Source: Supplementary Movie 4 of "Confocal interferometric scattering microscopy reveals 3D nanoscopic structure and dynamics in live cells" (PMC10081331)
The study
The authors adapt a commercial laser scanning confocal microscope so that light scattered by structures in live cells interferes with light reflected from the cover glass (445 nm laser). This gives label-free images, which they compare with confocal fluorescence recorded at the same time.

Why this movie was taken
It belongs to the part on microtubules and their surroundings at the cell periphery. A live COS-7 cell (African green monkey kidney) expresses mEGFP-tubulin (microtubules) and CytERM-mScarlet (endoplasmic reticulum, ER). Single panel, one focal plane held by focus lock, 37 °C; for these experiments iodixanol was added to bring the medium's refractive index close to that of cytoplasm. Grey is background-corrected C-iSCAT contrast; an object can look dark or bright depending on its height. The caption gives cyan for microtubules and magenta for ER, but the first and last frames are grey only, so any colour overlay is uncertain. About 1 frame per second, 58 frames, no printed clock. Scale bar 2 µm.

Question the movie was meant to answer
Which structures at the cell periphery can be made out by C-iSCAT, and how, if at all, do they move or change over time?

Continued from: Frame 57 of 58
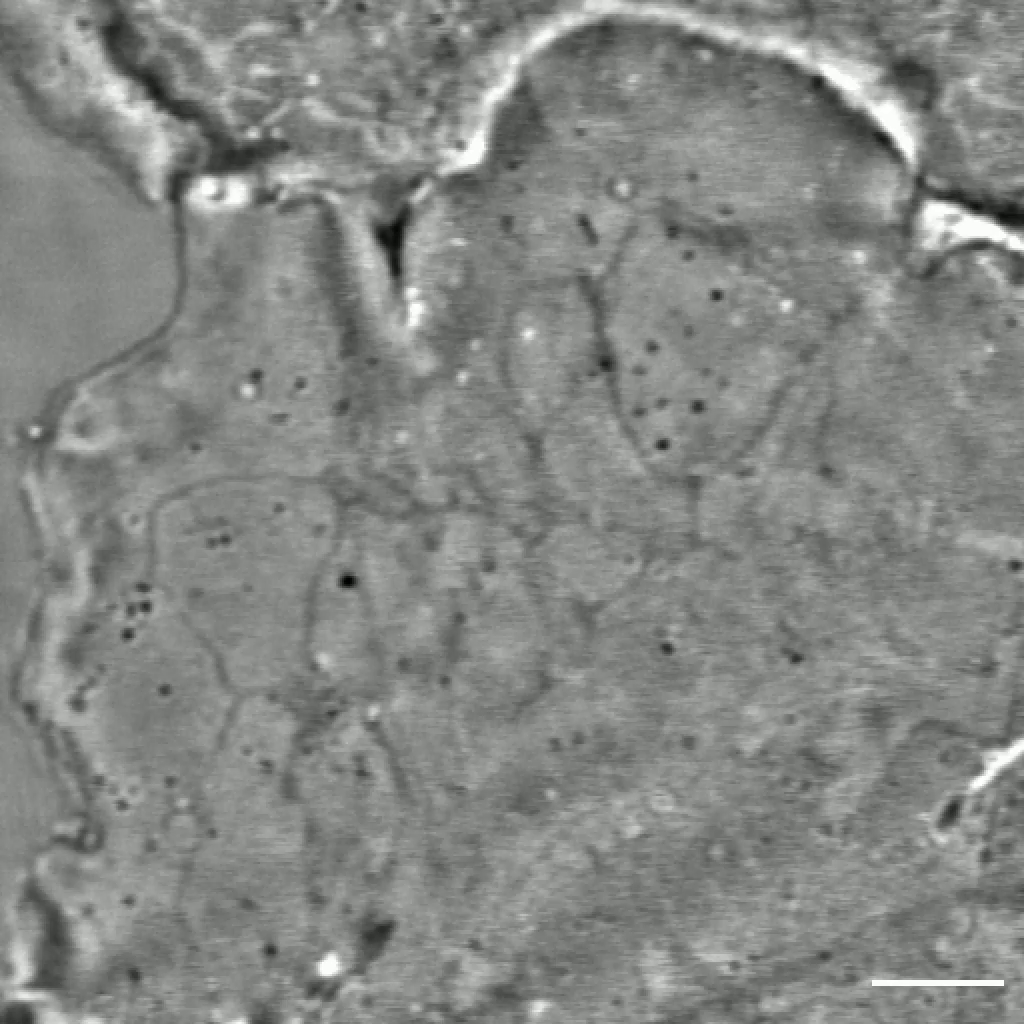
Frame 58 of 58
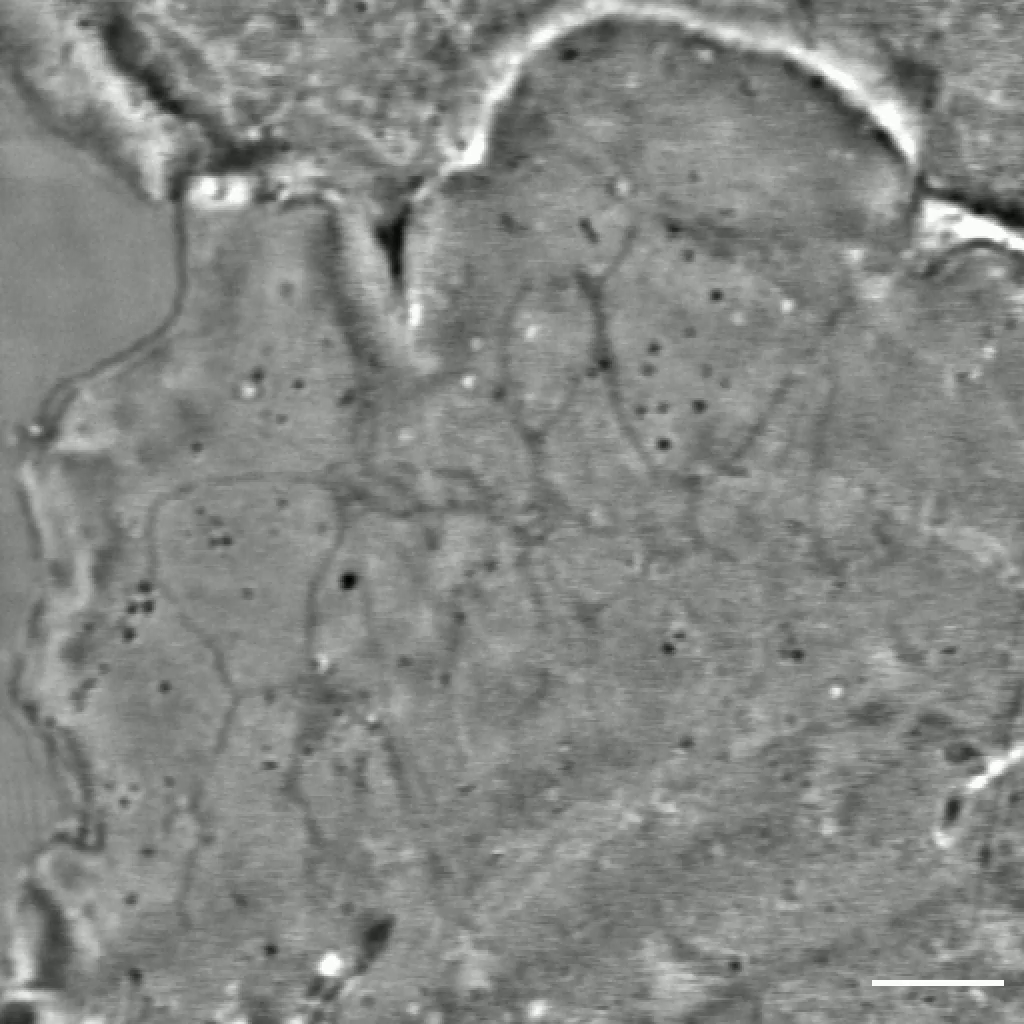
The parked vesicle and the free edge hold still over this last second, and most of what changes in the ER is how clearly it shows. Under the lobe, the lower limb of the small polygon stands out again between the lower junction and the upright strand. It was visible several seconds ago and had only dimmed, so a small shift in height explains it better than a new tubule extending and fusing. A tubule below the small loop and strands toward the cell interior can also be followed farther at once, which again suggests height or focus more than simultaneous growth.

The possible mitochondrion keeps its dark tip, but its rod looks narrower and more beaded, and its short side arm, almost invisible a second ago, is dark again. An arm that fades and returns this quickly is more likely crossing the focal plane than breaking and rejoining; fragmentation is not shown. Nearby, some dark and bright dots appear, probably vesicles arriving or changing height.

Over the minute, C-iSCAT showed a restless ER, mostly fixed dots with one vesicle that ran, reversed and parked, and an edge that advanced along one stretch while it drew in along another. Microtubules scatter so weakly here that only faint lines and the path of the vesicle hint at them.

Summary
The thin periphery of this COS-7 cell combines a constantly rewired ER with dots that are mostly held in place and vesicles that are occasionally transported. By about 8 s one ER tubule behind the cleft had become two. At 16 s they formed a small loop, which seemed to merge briefly around 24–25 s and was open again within seconds. Under the lobe, tubules made and lost connections: a large polygon closed at about 47 s and lost one side from view by about 53 s, while a smaller polygon formed beside it and stayed. Junction sliding, fusion and detachment fit these changes; tension-driven sliding and loop closure are known from other COS-7 cells (PMC11494354). Height shifts could mimic some of them.

One vesicle ran about 1.6 µm toward the cleft in steps (about 24–29 s), jumped back 0.6 µm and parked. From 44 to 48 s it ran nearly 3 µm inward, then stopped again. That pattern is probably transport by opposing motors along a microtubule. A possible mitochondrion repeatedly changed shape or height. The free edge was not still: its concave stretch moved outward by up to about 0.4 µm, while a stretch farther from the cleft drew in by at least 0.5 µm.

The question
The movie answers it for the ER and only partly for microtubules. C-iSCAT shows the cell boundary, a branching ER network, vesicle-sized bodies and a larger organelle, probably a mitochondrion. The movie itself stays grey, but fluorescence in the close-up movie of the same region matches the first frame: CytERM follows the main strands behind the cleft, including the straight lengthwise one. The network rearranges within seconds (frames 9, 17, 33 and 49). Most dots that can be followed stay put, but one vesicle moves, reverses, parks and moves again (frames 25–33 and 45–49), then parks (49–58). Microtubules remain hard to see: tubulin lines cross the polygon behind the cleft where scattering shows at most faint straight lines. The inward run lies within about 0.15 µm of one tubulin line, recorded some 45 s earlier, which supports a microtubule track without proving it. Changes in height keep some appearances and disappearances uncertain.

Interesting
1. One vesicle stays on the same ER-like strand under the lobe for the whole minute (frames 1–58), within about 0.1 µm, while neighbouring tubules change. It could mark an ER–organelle contact that anchors the strand. I am confident it persists, but not that it is a contact. Endosome or lysosome markers, contact-site reporters and tether depletion could test this.

2. The number of dark dots inside the polygon under the lobe rises steadily, from about three to about nine over the minute, and one stays from frame 17 onward. They may be vesicles captured near the basal membrane, or clathrin-coated pits: in the paper's clathrin movie, clathrin spots tend to coincide with dark scatterers. In other cells coated pits last about a minute and plaques several minutes (PMC2731173). Confidence in the rise is moderate, in its cause low, because a shift in height could reveal dots. A clathrin or AP2 marker in TIRF, with z-stacks, would separate pit assembly, vesicle arrival and refocusing.

3. Neighbouring stretches of the free edge move in opposite directions at once, so drift of the whole image cannot explain it. This suggests locally balanced protrusion and retraction. Confidence is moderate, since a thinning, sloping membrane could shift the contrast at the edge. Kymographs with an actin or membrane marker, with and without Arp2/3 or myosin II inhibition, would test it.

